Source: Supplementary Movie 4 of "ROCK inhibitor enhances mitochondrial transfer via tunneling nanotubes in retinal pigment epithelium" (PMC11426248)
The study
The authors culture ARPE19 cells, a human retinal pigment epithelial line, with or without Y-27632, and examine thin intercellular tubes (nanotubes), passage of mitochondria between cells, the cytoskeleton and where mitochondria lie inside cells.

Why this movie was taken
It is the untreated control (no Y-27632) for live imaging of treated cells. Two ARPE19 populations are mixed 1:1 in direct contact: one has mitochondria labelled with mito-GFP (green); the other has mitochondria labelled with mito-RFP (red) and is also stained with Cell Trace Violet (blue), which marks the cell body. Red and blue can overlap as pink or purple. Single-panel fluorescence time-lapse, live at 37°C and 5% CO2; the methods give a 40X objective for live imaging. Frame interval, total duration and scale are not stated, and no clock or scale bar is visible in the first and last frames.

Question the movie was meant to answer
Without the inhibitor, how do the mitochondria and the shapes and positions of the cells behave over time?

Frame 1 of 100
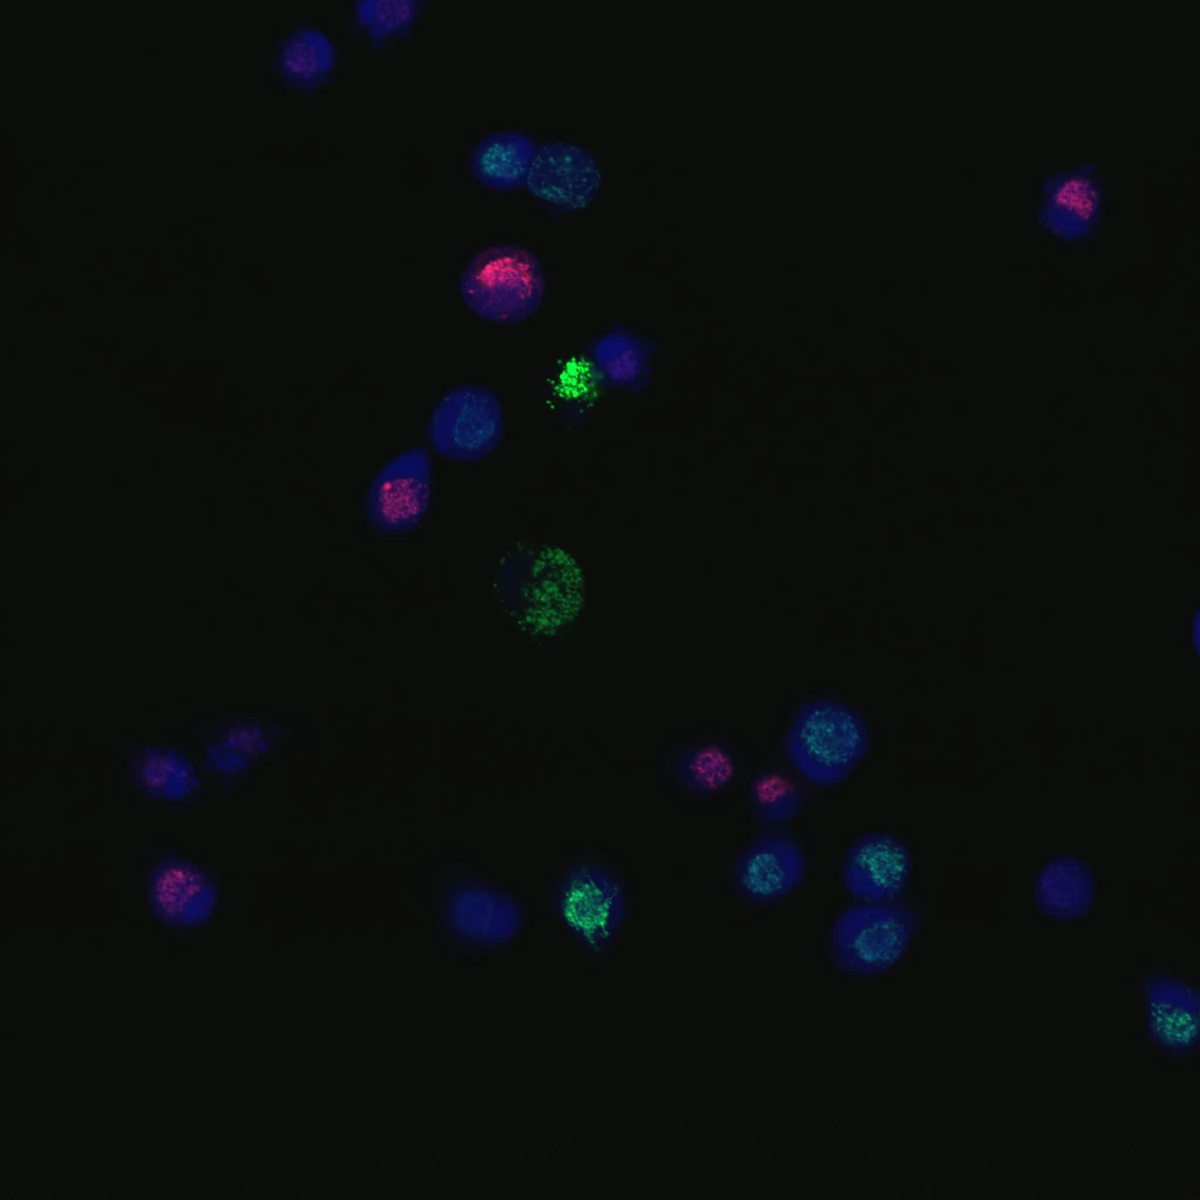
ARPE19 cells come from the retinal pigment epithelium, the layer that supports photoreceptors and depends heavily on mitochondria. Once attached, such cells normally spread on actin stress fibres and focal adhesions, while microtubule motors distribute their mitochondria. ROCK drives myosin II contractility, which favours rounding and tension; cells in other systems extend long, thin processes when it is blocked. This untreated control leaves ROCK active and asks how far cells spread, move and share mitochondria unaided.

At the start, the cells are sparse, mostly round or short ovals, singly or in small groups, so they have probably been plated recently and have barely spread. Their mitochondria are packed into a compact mass, often to one side of the cell body, with little reaching the edge. In two strongly mito-GFP cells they are separate dots, suggesting fragmented mitochondria, perhaps from stress or replating; a third has short filaments at its margin. No nanotube is visible, though mitochondrial labels and a cytoplasmic dye could miss a thin one.

Many cells with mito-GFP also carry Cell Trace Violet, which the mixing design does not predict. Dye carry-over or channel bleed-through is likelier than transfer this early, so double labelling alone cannot prove mitochondrial exchange.

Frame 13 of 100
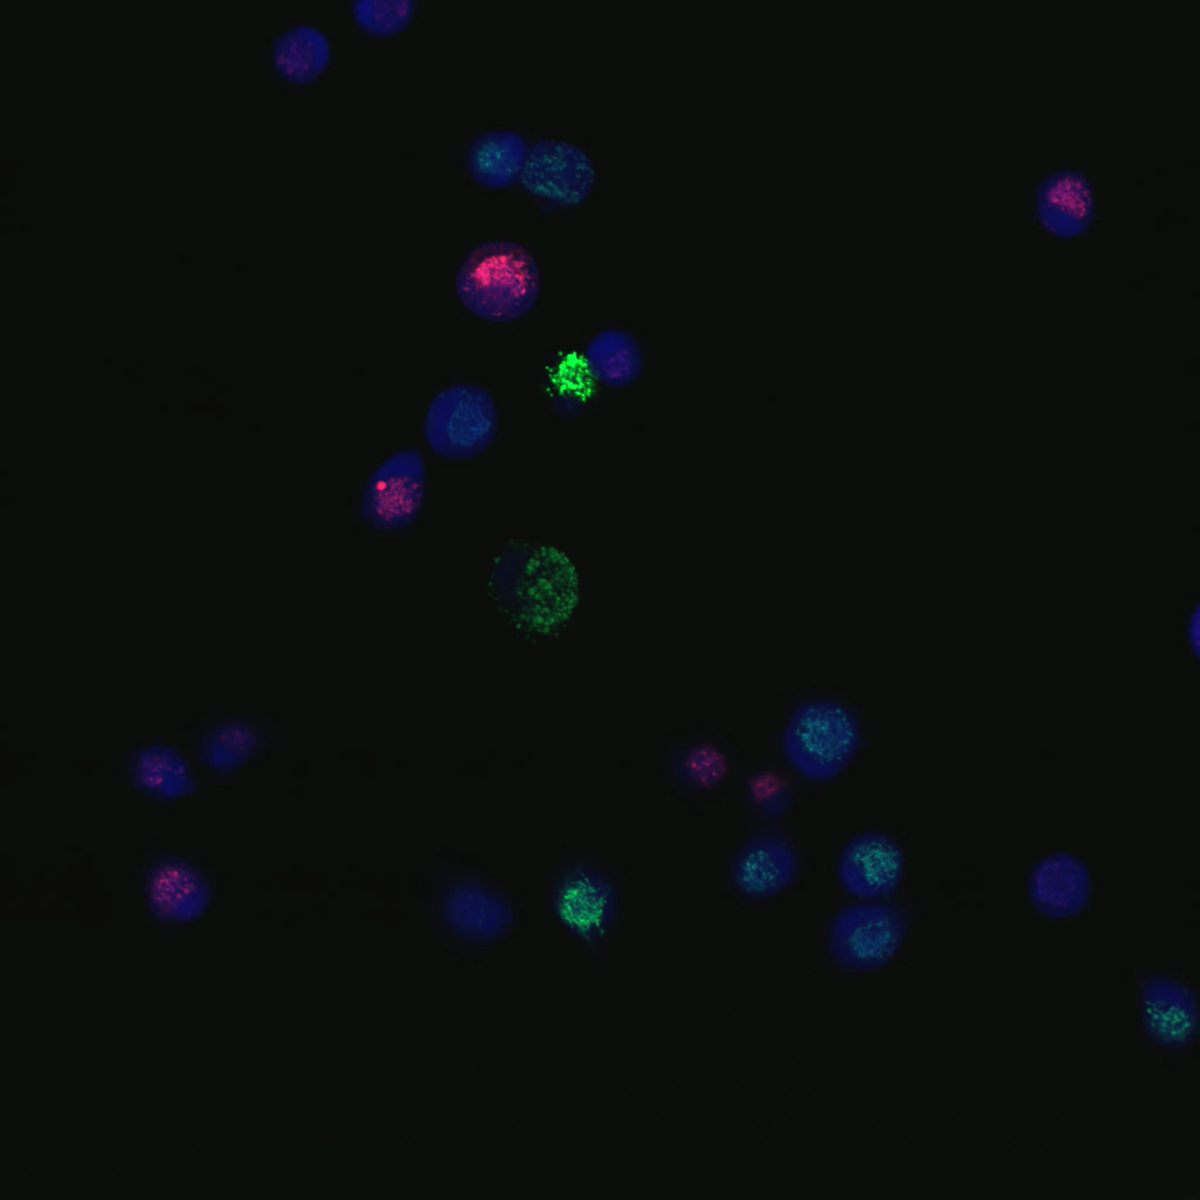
The cells are not spreading yet. Several have instead become rounder, with the mito-RFP cell at the upper right, the one touching the brightest mito-GFP cell and one at the top edge losing the short, ragged projections they had at the start, all within the first few frames. Active ROCK and myosin II probably tighten the cortex faster than weak adhesions can hold the edge out. Those projections could have been small blebs or early protrusions. One cell of the pair at the left still keeps a bumpy margin, so rounding is not simultaneous.

The mito-GFP cell with marginal filaments seems to lose its lower tail of mitochondria, but its upper filaments and the cells around it dim together, so a shift in focus is likelier than withdrawal. Elsewhere the mitochondria keep their arrangement: they stay dotted in the large mito-GFP cell and off-centre in most mito-RFP cells. A bright mito-RFP spot in one cell persists and stands out more, perhaps a swollen or clumped mitochondrion. The uppermost cell of the mito-GFP group now has a small dark gap among its mitochondria, possibly a vacuole.

The cells hold their relative positions, as the small common shift is stage drift. No bridge or mitochondrial transfer is visible.

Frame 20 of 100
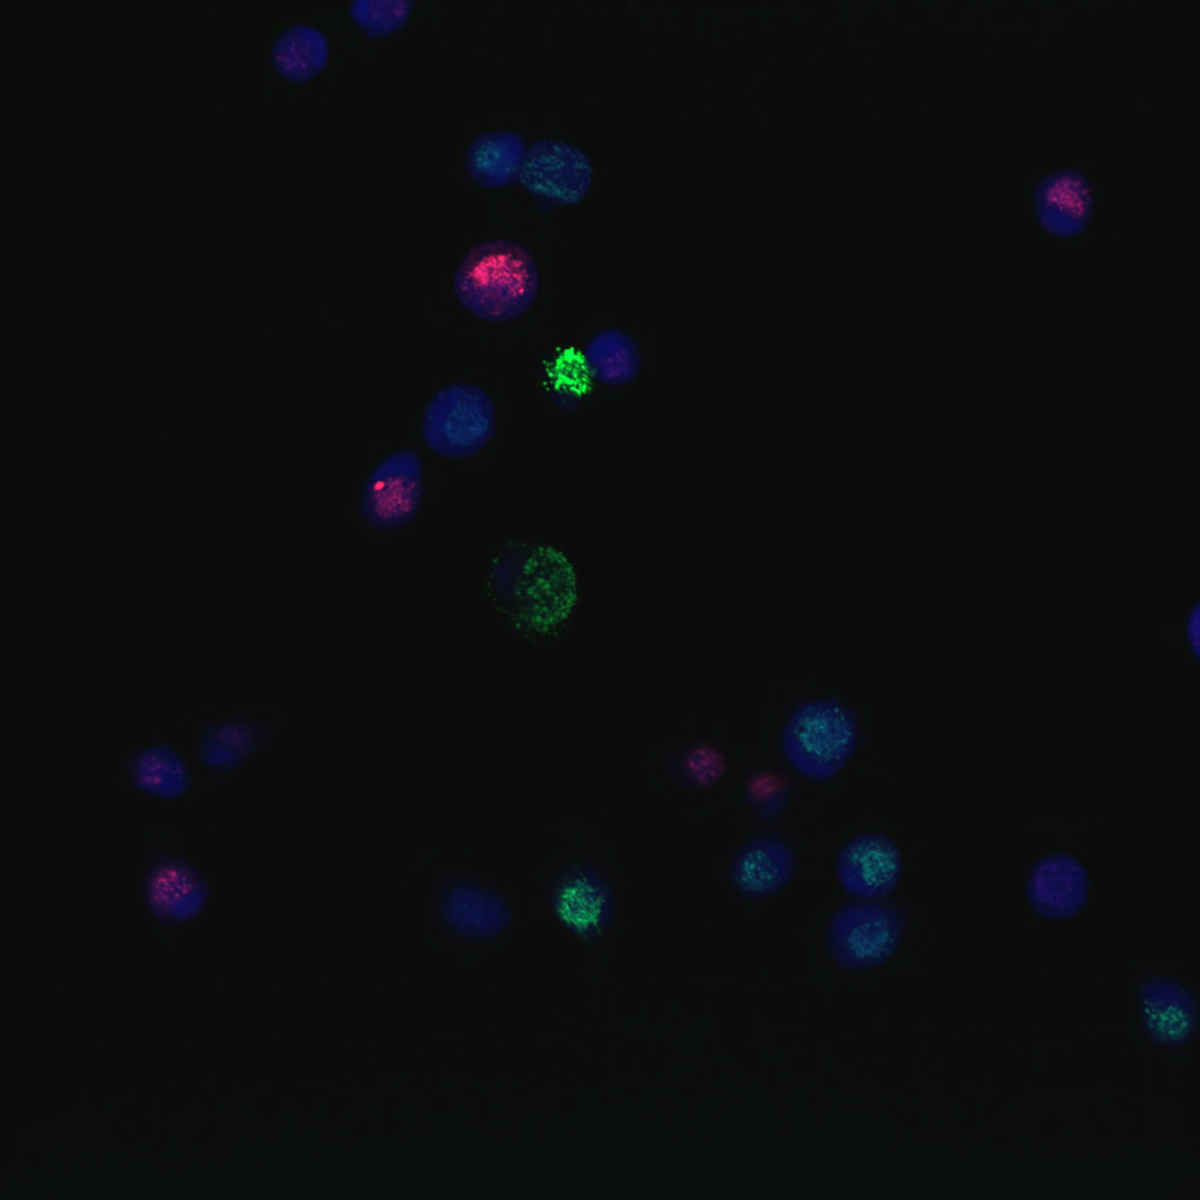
Most cells have settled into a rounded state, and none of them spreads or sends out a process. The pair at the left catches up: the cell that still had a bumpy margin is now smooth, so cortical tension from active ROCK and myosin II probably still outweighs any hold at the edge. Because the frame interval is unknown, this could also simply be a short stretch of a slow process.

The clearest activity is in the brightest mito-GFP cell. The whole cell, both its mitochondria and the faint dyed patch below them, begins to slide along the flank of its rounded mito-RFP neighbour, by about a tenth of the neighbour's diameter, while the neighbour stays put. Weak adhesion that lets a round cell slip or roll is the simplest explanation, since no leading edge is seen. Its mitochondrial dots also regroup slightly. No discrete mito-GFP appears inside that neighbour despite the close contact, so touching has not led to detectable transfer. Elsewhere mitochondria stay clustered or dotted as before, and the bright mito-RFP spot persists in its cell, which suggests a stable clump or swollen organelle.

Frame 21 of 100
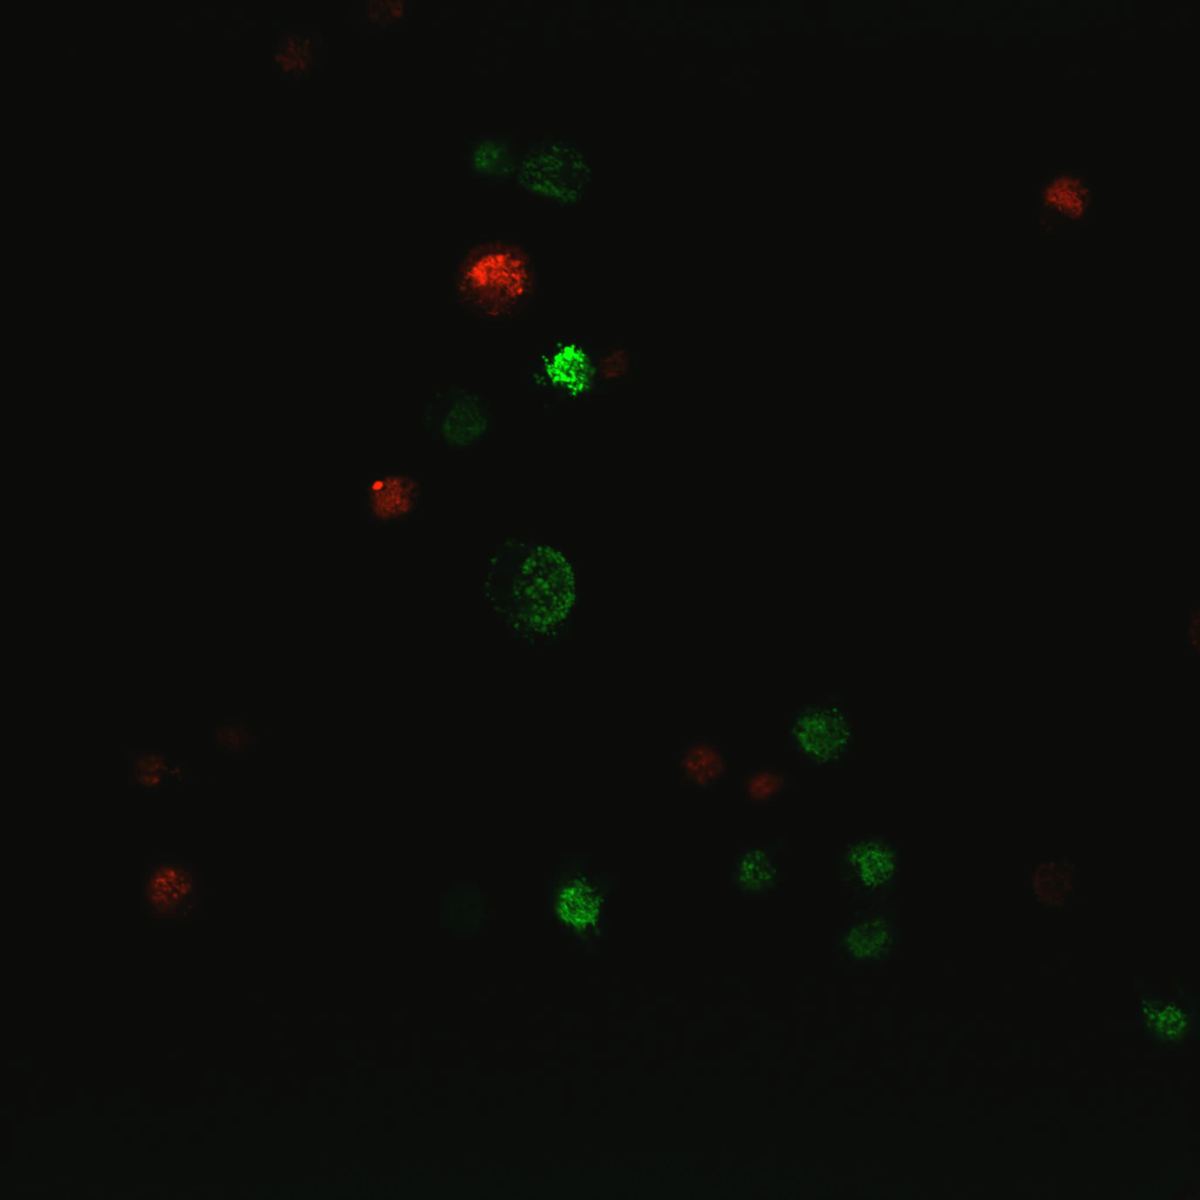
The cells themselves barely change in this step. Cell Trace Violet vanishes from every cell at once while mito-GFP and mito-RFP persist, so the violet channel was probably lost or switched off; dye leakage or cell death would not strike all cells together. Cell edges can now be judged only from faint label around the mitochondria.

Without the dye, the two populations separate clearly: each visible cell shows mainly mito-GFP or mito-RFP, with no convincing mixture. This supports the view that the violet in mito-GFP cells was not evidence of exchange. Bleed-through from mito-GFP cannot be its main source, because that violet filled whole cell bodies and was weak in the very brightest mito-GFP cell; dye carry-over or autofluorescence fits better.

The brightest mito-GFP cell slips slightly further along its mito-RFP neighbour, and its dots shift with it. No mito-GFP is detectable in the body of that neighbour beyond the faint spill-over seen in all mito-RFP cells.

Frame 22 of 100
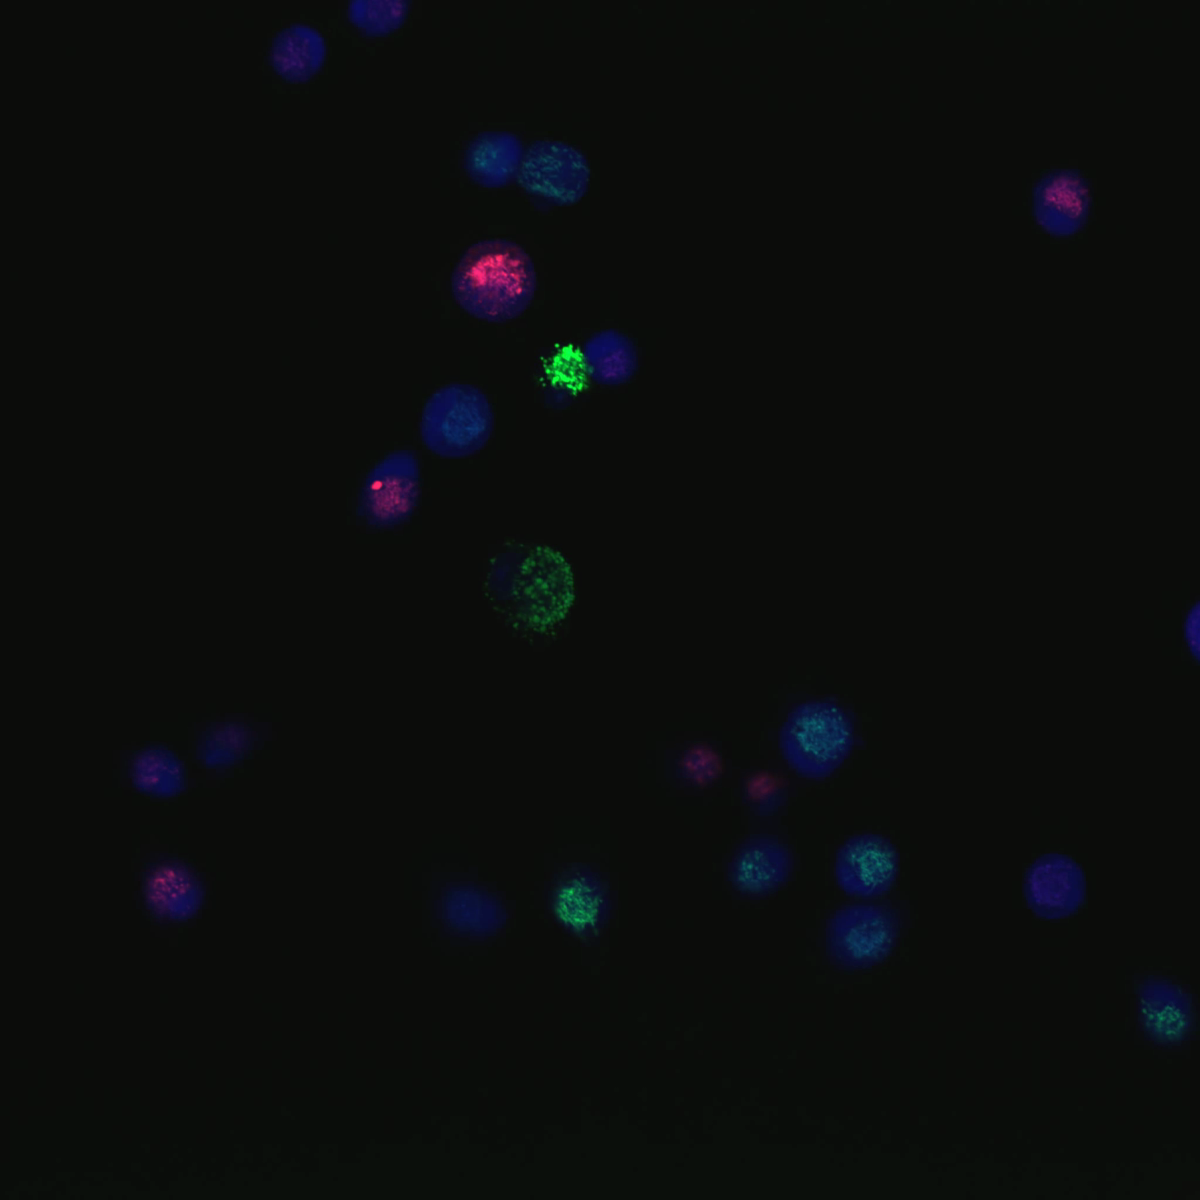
The cells stay rounded and close to where they were, and Cell Trace Violet is back in all of them at about its former strength. The loss was therefore a one-frame gap in the violet channel. A covalently bound dye would not leave every cell and return together.

With the cell bodies visible again, the mitochondria still fill only part of many cells, leaving a broad dyed region free of them. This is probably the nucleus plus cytoplasm that the organelles have not entered, as expected in a cell that has not spread its microtubule array.

The dye sorts the populations poorly: several mito-GFP cells are strongly violet. Two small mito-RFP cells near the mito-GFP group now look only weakly violet, but the smaller had a clear dyed area at the start, and both their labels have dimmed together with those of many cells in this part of the field, so a focus shift accounts for much of it. Uneven staining or dye carry-over could explain the rest, so mito-GFP and mito-RFP are the better guides to origin.

The brightest mito-GFP cell shuffles its dots slightly, but none appears inside its mito-RFP neighbour.

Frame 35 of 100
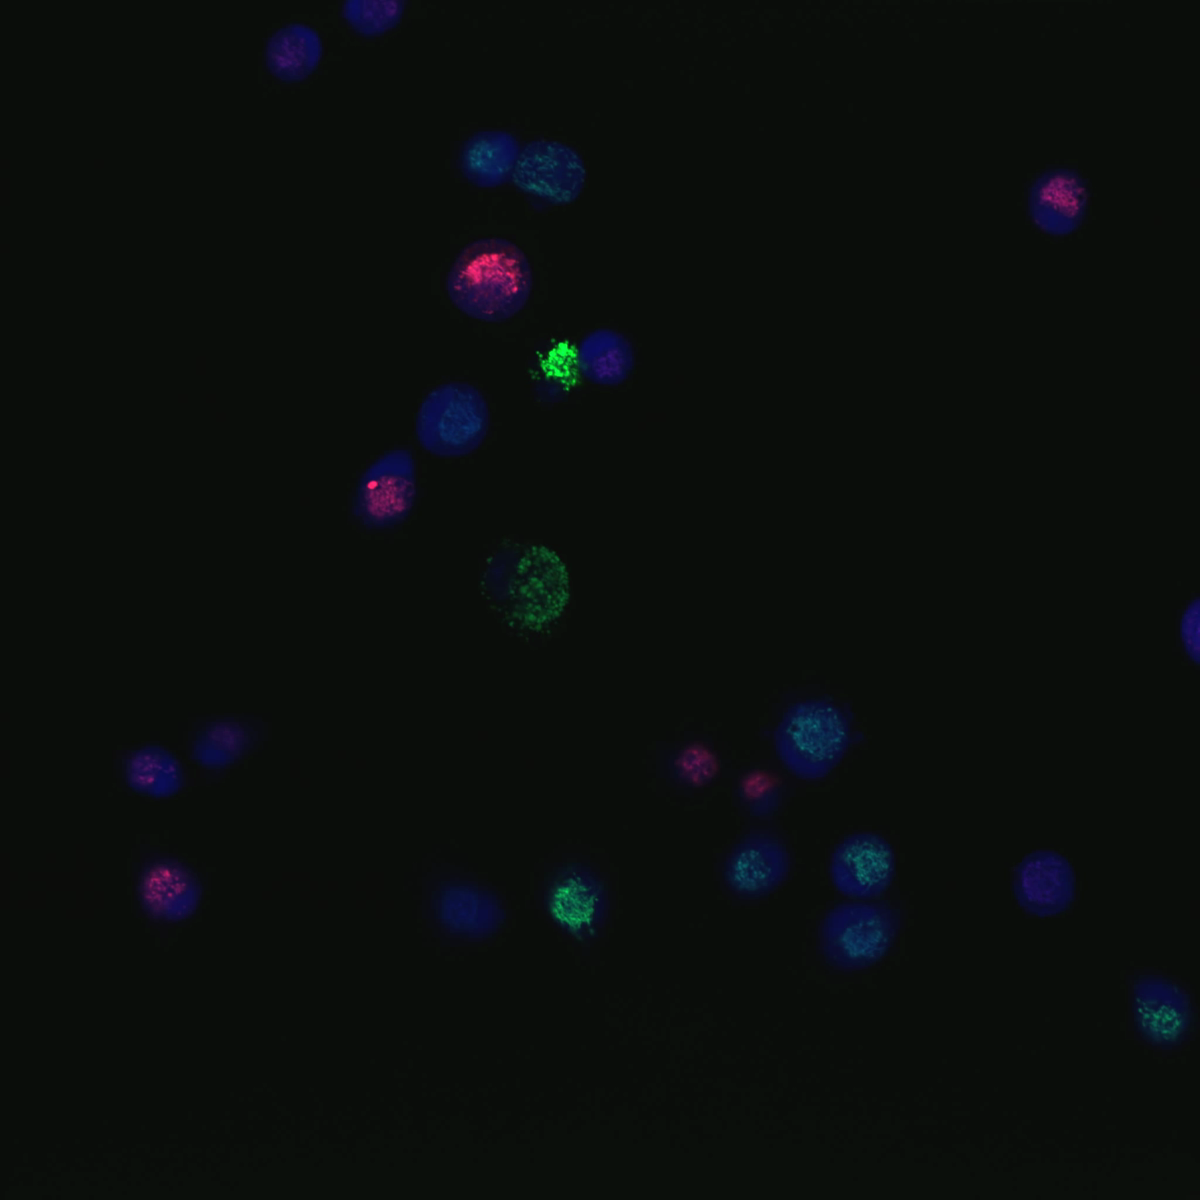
The cells remain rounded, so continued imaging has still not brought spreading, processes or a visible bridge. The main mover is the brightest mito-GFP cell, which goes on sliding along its stationary mito-RFP neighbour. Since the early frames it has shifted by about a quarter of the neighbour's diameter, carrying its dyed patch with it. It shows no leading edge, so it is probably rolling or slipping on weak adhesions rather than crawling. The isolated, faintly mito-RFP cell near the right edge also departs from the shared drift, but by less than a tenth of its width.

Inside the cells, mitochondria rearrange modestly. The large mito-RFP cell keeps about three quarters of its label in the half where it lay at the start, so its cap is an established asymmetry. In the upper-right mito-RFP cell, a small dark, dye-free space is opening at the margin beside the mitochondria. A swelling vacuole would exclude both labels in this way, although a focus change could help reveal one already there.

No mito-GFP dots appear inside the touching neighbour, so prolonged contact still gives no detectable transfer.

